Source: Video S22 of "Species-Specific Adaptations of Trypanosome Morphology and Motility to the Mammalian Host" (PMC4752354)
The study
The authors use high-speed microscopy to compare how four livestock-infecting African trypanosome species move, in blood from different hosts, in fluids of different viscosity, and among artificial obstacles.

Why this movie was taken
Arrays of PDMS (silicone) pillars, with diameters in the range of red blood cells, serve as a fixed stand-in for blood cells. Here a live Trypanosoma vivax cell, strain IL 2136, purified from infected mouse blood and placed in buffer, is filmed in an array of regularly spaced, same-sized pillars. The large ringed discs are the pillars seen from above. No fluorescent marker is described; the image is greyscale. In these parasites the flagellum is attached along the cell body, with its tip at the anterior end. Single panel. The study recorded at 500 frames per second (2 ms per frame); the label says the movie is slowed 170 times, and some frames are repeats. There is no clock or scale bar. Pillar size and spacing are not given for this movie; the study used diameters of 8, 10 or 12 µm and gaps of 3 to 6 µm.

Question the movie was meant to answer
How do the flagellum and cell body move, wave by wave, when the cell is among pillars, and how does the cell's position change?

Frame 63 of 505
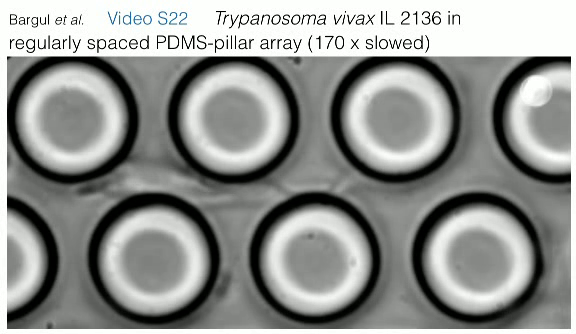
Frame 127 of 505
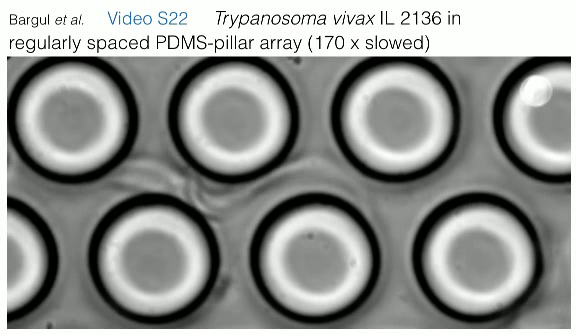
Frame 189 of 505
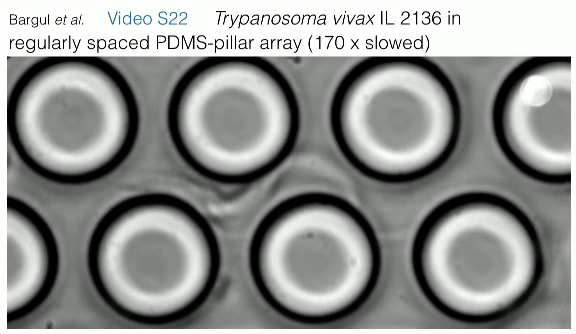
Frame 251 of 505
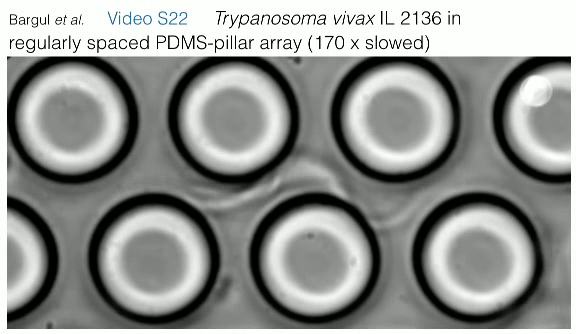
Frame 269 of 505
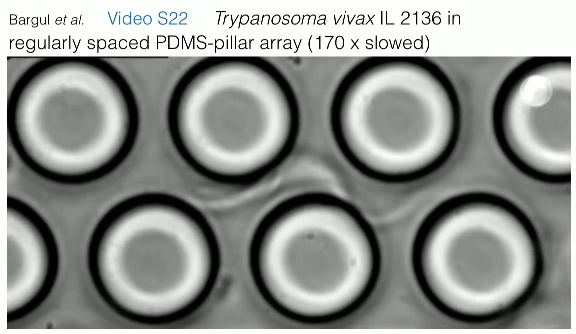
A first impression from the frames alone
Bend spacing approaches the pillar spacing during advance and is shorter when the cell slips. Seen: at about frames 43-63 the two slanted anterior segments are only about a third to two fifths of a pillar spacing apart. During advance, for example at 289-310, the rear trough and front trough lie nearly one spacing apart, on either side of the second lower pillar. By about 419-471 the limb's trough and the next trough ahead are only about half to two thirds of a spacing apart, and the rear also looks finely undulating. Inference: the array may stretch or entrain the flagellar wave to its own period, with grip lost when wave and lattice no longer match. This would be a geometric reason for the stall that the notes do not consider. The distances are rough readings from a faint, partly defocused cell, and the early slants may mark half-waves or out-of-plane turns.

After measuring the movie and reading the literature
Parasite's waves shorten as it stalls among pillars
In one swimming trypanosome filmed for about a tenth of a second, body waves were about as long as the pillar spacing while it moved forward and flattened to about half that length as it stalled; that a trypanosome must fit its wave to obstacles was already known, and whether the pillars set the wave was not tested.

What cannot be tested comes first. Entrainment requires arrays of different period; none could be traced. Departure from the plane requires depth; there is none, and contrast as a substitute gave a mixed answer. Everything here is one cell, one advance and one stall: about 50 distinct images in some 100 ms.

A Trypanosoma vivax cell threads between two staggered rows of pillars. The first reader proposed that its bends are one pillar spacing apart during advance and closer during slip, and that the array may entrain the flagellar wave.

The late part of the observation is seen. In units of the lattice period (162 px), troughs are 1.11 to 0.92 apart in 6 of 6 traced advance images and 0.63 to 0.54 in 5 of 5 stall images. The early part is not confirmed: the two slants are limbs of one trough, so two fifths is half a wave, and the whole spacing there rests on a pillar rim.

Following the same bends is more informative. One crest stays at x 293-307 while the next closes from 0.84 to 0.37 periods in 36 ms, and bend height falls from about 75 to 3 px. The fall survives three backgrounds, but one gives larger late values, so its size and timing are uncertain. Shortening begins while the rear still advances; the fastest measured advance, admittedly noisy, comes when the crest pair is already well below one period. That speaks against match as the condition for grip in this event.

The likeliest account, at about 45%, is geometry: tall in-plane bends fit only into gaps that recur every period, and flattening or tilting of the beat costs grip. Projected length falls, but contrast falls at one bend and rises at two other places, so tilt is inferred, not shown. Real shortening of waves against a held bend remains possible (25%). Two IL 2136 cells without pillars show spacings of 4.6-9.4 µm, so most lengths seen here need no array; the longest may exceed that range if the period is 11 µm, itself inferred.

The paper says fast cells fit their waveform and keep their beat in the pillar plane, and describes shorter waves under resistance; its only pillar figure plots speed. Heddergott et al. already state that wavelength and amplitude must match pillar spacing for top speed, and C. elegans obeys the same rule.

Thus the late shortening is confirmed in one event, entrainment is not supported, and the matching principle is known. Only the measured closing of bends on a nearly stationary crest is left as new.

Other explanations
1. Lattice entrainment, grip lost on mismatch (reader's; ~12%). For: 1.02, 1.02, 0.99 a at f229-269, and up to 1.11 a, about 12 µm if a = 11 µm, above the 4.6-9.4 µm seen without pillars. Against: 0 arrays of other period; no sustained lock; the tracked crest pair is already at 0.83 falling to 0.68 a when the rear-edge advance is fastest (7.2 px per image, f309-349, noisy), so match does not coincide with best advance here. The 11 µm is inferred from S20-like ring proportions.

2. Real wave shortening on the cell, e.g. fresh waves running up to a held bend (~25%). For: arc distance between the same bends falls, so the change is not just taller folding; S17 legend describes several smaller wavelengths under mechanical resistance. Against: arc distance in projection also falls if the body tilts; projected total length falls. I withdraw my earlier argument that in-plane crowding must raise amplitude.

3. Ordinary variation between waves, coincident with the stall (~13%). For: 4.6-9.4 µm without pillars, 2 cells; late values are ~4-7 µm at the inferred scale. Against: lowest value (~4.1 µm) is just below that range; one cell cannot test coincidence. The 4.6 µm gap in S10 is from a shallow wiggle and is itself doubtful.

4. Tracing and imaging artefact (~5% for the late fall as a whole; likely for the early phase). Background choice changes the late magnitude.

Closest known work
Nearest: PMC3499580 (Heddergott 2012; passages opened). T. brucei in PMDS-type (PDMS) pillars: only forward swimmers whose flagellar wavelength and amplitude matched pillar spacing reached maximum directional velocity. Same principle; species differs, and I found no following of one wave into a stall in the passages read. PMC4752354 (source, opened): waveform fitting, plane registration, short waves under resistance; spacing not measured. PMC2430527 (C. elegans among posts; passages opened): ten-fold speed when wavelength matches post periodicity. Left as new: only the measured shortening of bends in front of a nearly stationary crest, in 1 stall of 1 cell. Other search hits were read as abstracts only.

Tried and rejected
Rear-edge tracking jumped by up to 100 px in some frames; only mutually consistent values kept, so rates are rough. Lattice-copied background computed, not used. Spliced background gave discordant late values, reported above. Contrast as a depth proxy gave a mixed result. S20/S21 bends not traceable. Early 0.38 a rejected as a half-wave. Micrometre scale not fixed: ring-to-period ratio suits 8/3 µm, but 10/4 or 12/5 are possible. Waypoints were set by hand, and I had read parts of the source paper before tracing, so tracing was not blind. Earlier claim that crowding must raise amplitude withdrawn.

